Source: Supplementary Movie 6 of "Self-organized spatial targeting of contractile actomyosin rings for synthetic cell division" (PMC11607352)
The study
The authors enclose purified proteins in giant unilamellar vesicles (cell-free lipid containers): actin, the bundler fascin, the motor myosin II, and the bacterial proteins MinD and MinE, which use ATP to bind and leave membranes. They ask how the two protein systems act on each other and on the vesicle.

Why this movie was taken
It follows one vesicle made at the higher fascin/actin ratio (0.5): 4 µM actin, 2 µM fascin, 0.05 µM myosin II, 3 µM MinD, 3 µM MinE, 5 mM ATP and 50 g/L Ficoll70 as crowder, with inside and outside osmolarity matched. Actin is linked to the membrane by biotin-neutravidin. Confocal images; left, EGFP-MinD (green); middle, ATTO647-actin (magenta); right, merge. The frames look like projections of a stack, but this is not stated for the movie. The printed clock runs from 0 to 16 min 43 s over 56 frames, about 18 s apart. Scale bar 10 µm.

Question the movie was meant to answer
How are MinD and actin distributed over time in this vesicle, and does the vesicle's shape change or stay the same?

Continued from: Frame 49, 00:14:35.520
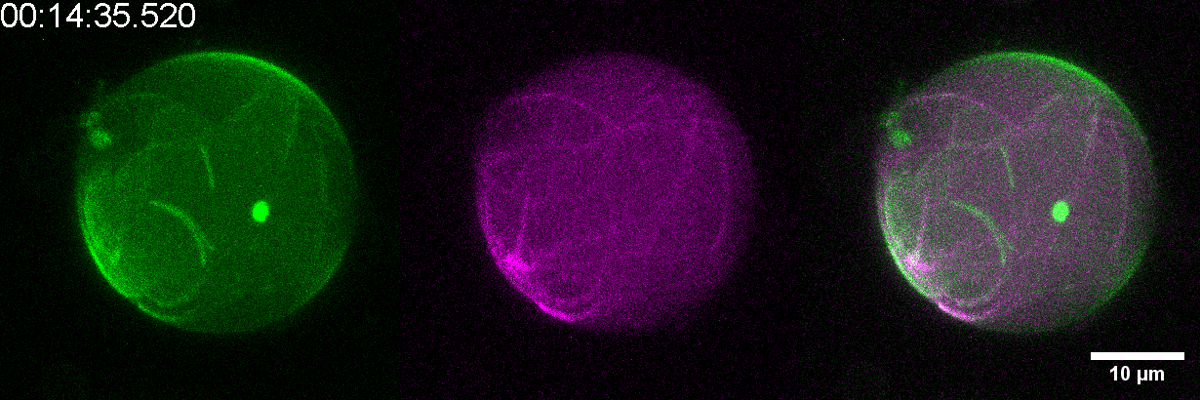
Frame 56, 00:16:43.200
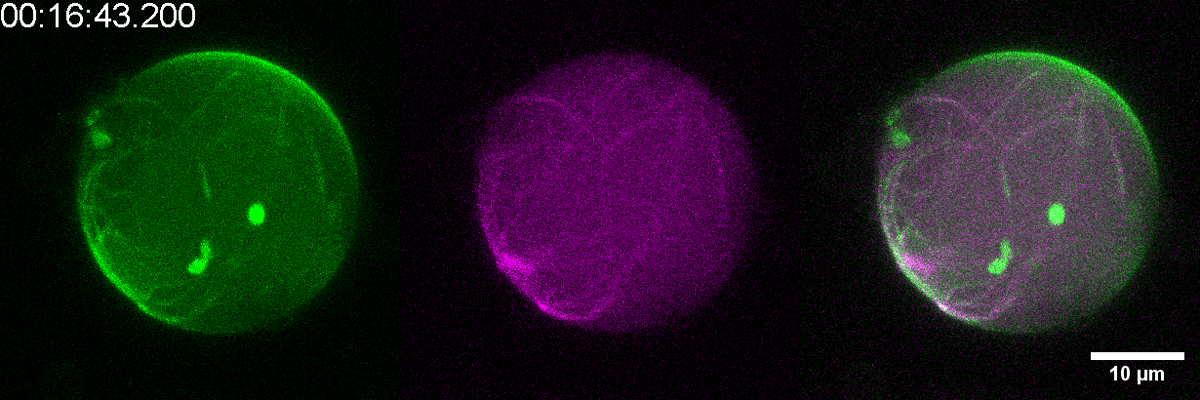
A MinD-rich line on the vesicle face grows, then collapses into a compact body. The curved line lengthens from about 9 to 13-14 µm by 16:06 as its forked end becomes one thick strand. Within the next 18 s it is replaced by an irregular clump near its lower end, which tightens to about 4 µm by 16:43. The clump at first carries about as much MinD signal as the line did, so the coated material was gathered up rather than released and rebound. Slow growth and sudden shortening fit a MinD-coated membrane tubule or deep fold losing tension and retracting, and MinD binding is known to lengthen membrane tubes reversibly in another reconstitution (PMC7986748); a MinD assembly could also collapse. The older compact spot likewise rounded up as its attached line faded, so it may share this origin.

The straighter line lengthens, then thins and shortens without clumping, so collapse is not inevitable. Neither line has an obvious actin partner.

MinD still turns over elsewhere: its cap stays dim and short until about 15:30, then brightens and extends down the opposite flank, while the focus-side haze sharpens into a narrower rim and fine lines. The actin focus stays anchored as its straight spoke disappears. The vesicle remains nearly round, so these local rearrangements leave no lasting large-scale deformation.

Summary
The vesicle membrane carries two ATP-dependent systems with different dynamics. MinD binds it with ATP and MinE triggers its release, so MinD keeps relocating. Fascin-bundled actin, tied to the membrane and probably gathered by myosin, forms a long-lived aster whose bundles appear to border the MinD domains.

Over the first 2:08, MinD made about one circuit of the rim. It then narrowed onto the focus side and spread back onto the opposite flank; from about 4:34 to 5:46 a sheet ran over the face from the focus to the far side, between actin bundles, and by 6:05 continued along the rim in the original direction. MinD held a far-side cap to about 8:30, spread toward the actin focus by 10:38, and broke into domains by about 12:00. The cap shrank from 14:35 and refilled after 15:30 while MinD-rich lines formed on the face; one collapsed into a clump after 16:06.

The aster kept one focus, drifting a few micrometres, while its spokes and bundles rearranged. Its bundles lost about 30% of their signal and lumenal actin about 13%, so uniform bleaching alone does not explain the loss. The membrane raised and reabsorbed lobes near 2:08 and 9:07-10:56 and a coated shoulder at about 6:41-7:54, but the vesicle never divided.

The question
The distribution is answered clearly. MinD is dynamic but irregular: it occupies the far side and focus flank at 0:00, the lower membrane at 2:08, the far side again at 6:05, the focus-side face at 10:38 and the far side and opposite flank at 16:43. From 1:31 the membrane beside the focus never empties. Actin stays polarised, with its dense focus on the same side throughout and no MinD-like circulation. In other work MinDE waves move mobile anchored proteins but not thick, static bundles (PMC6158289), which would fit.

Shape is answered partly. The vesicle deforms locally and reversibly, by about 1-2 µm, as at 2:08, 7:00 and 10:20, but remains nearly round, with no lasting large-scale change beyond becoming slightly smaller and rounder. Apparent projections may hide deformation in depth, and one vesicle without controls cannot show whether MinD, actin or their combination causes the bending. Min proteins without actin also deform liposomes (PMC6823393).

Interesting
1. The vesicle's outline shrinks from about 33 to 31 µm in diameter. A clear step of about 0.7 µm falls between 2:08 and 2:44, as the compact MinD body appears; the rest is spread over the first 90 s and the later minutes. Spare membrane may have been stored in the body, raising tension. Confidence is low: rotation or water loss could contribute. A lipid dye, 3D volume and area measurements, and micropipette tension control would test this.

2. MinD lines collapse into bodies that stay bright. These could be tubules or folds retracting, or protein assemblies. I am moderately sure of the collapse, which kept the MinD signal nearly constant, but not of its nature. Lipid imaging would distinguish them; bleaching a body would test MinD exchange.

3. MinD sheets end sharply along actin bundles, and lobes rise between them, so bundles may divide the membrane into compartments that steer both. I am fairly sure of the alignment but not of its cause. Vesicles without the biotin link would test it.

4. MinD redistribution looks slower after about 6:41 than in the first circuit. ATP depletion, MinD sequestration, actin barriers or altered membrane could explain it. I am moderately sure of the slowing at the visible rim, though hidden waves could mislead. Fast 3D imaging, ATP regeneration and actin-free vesicles would test this.

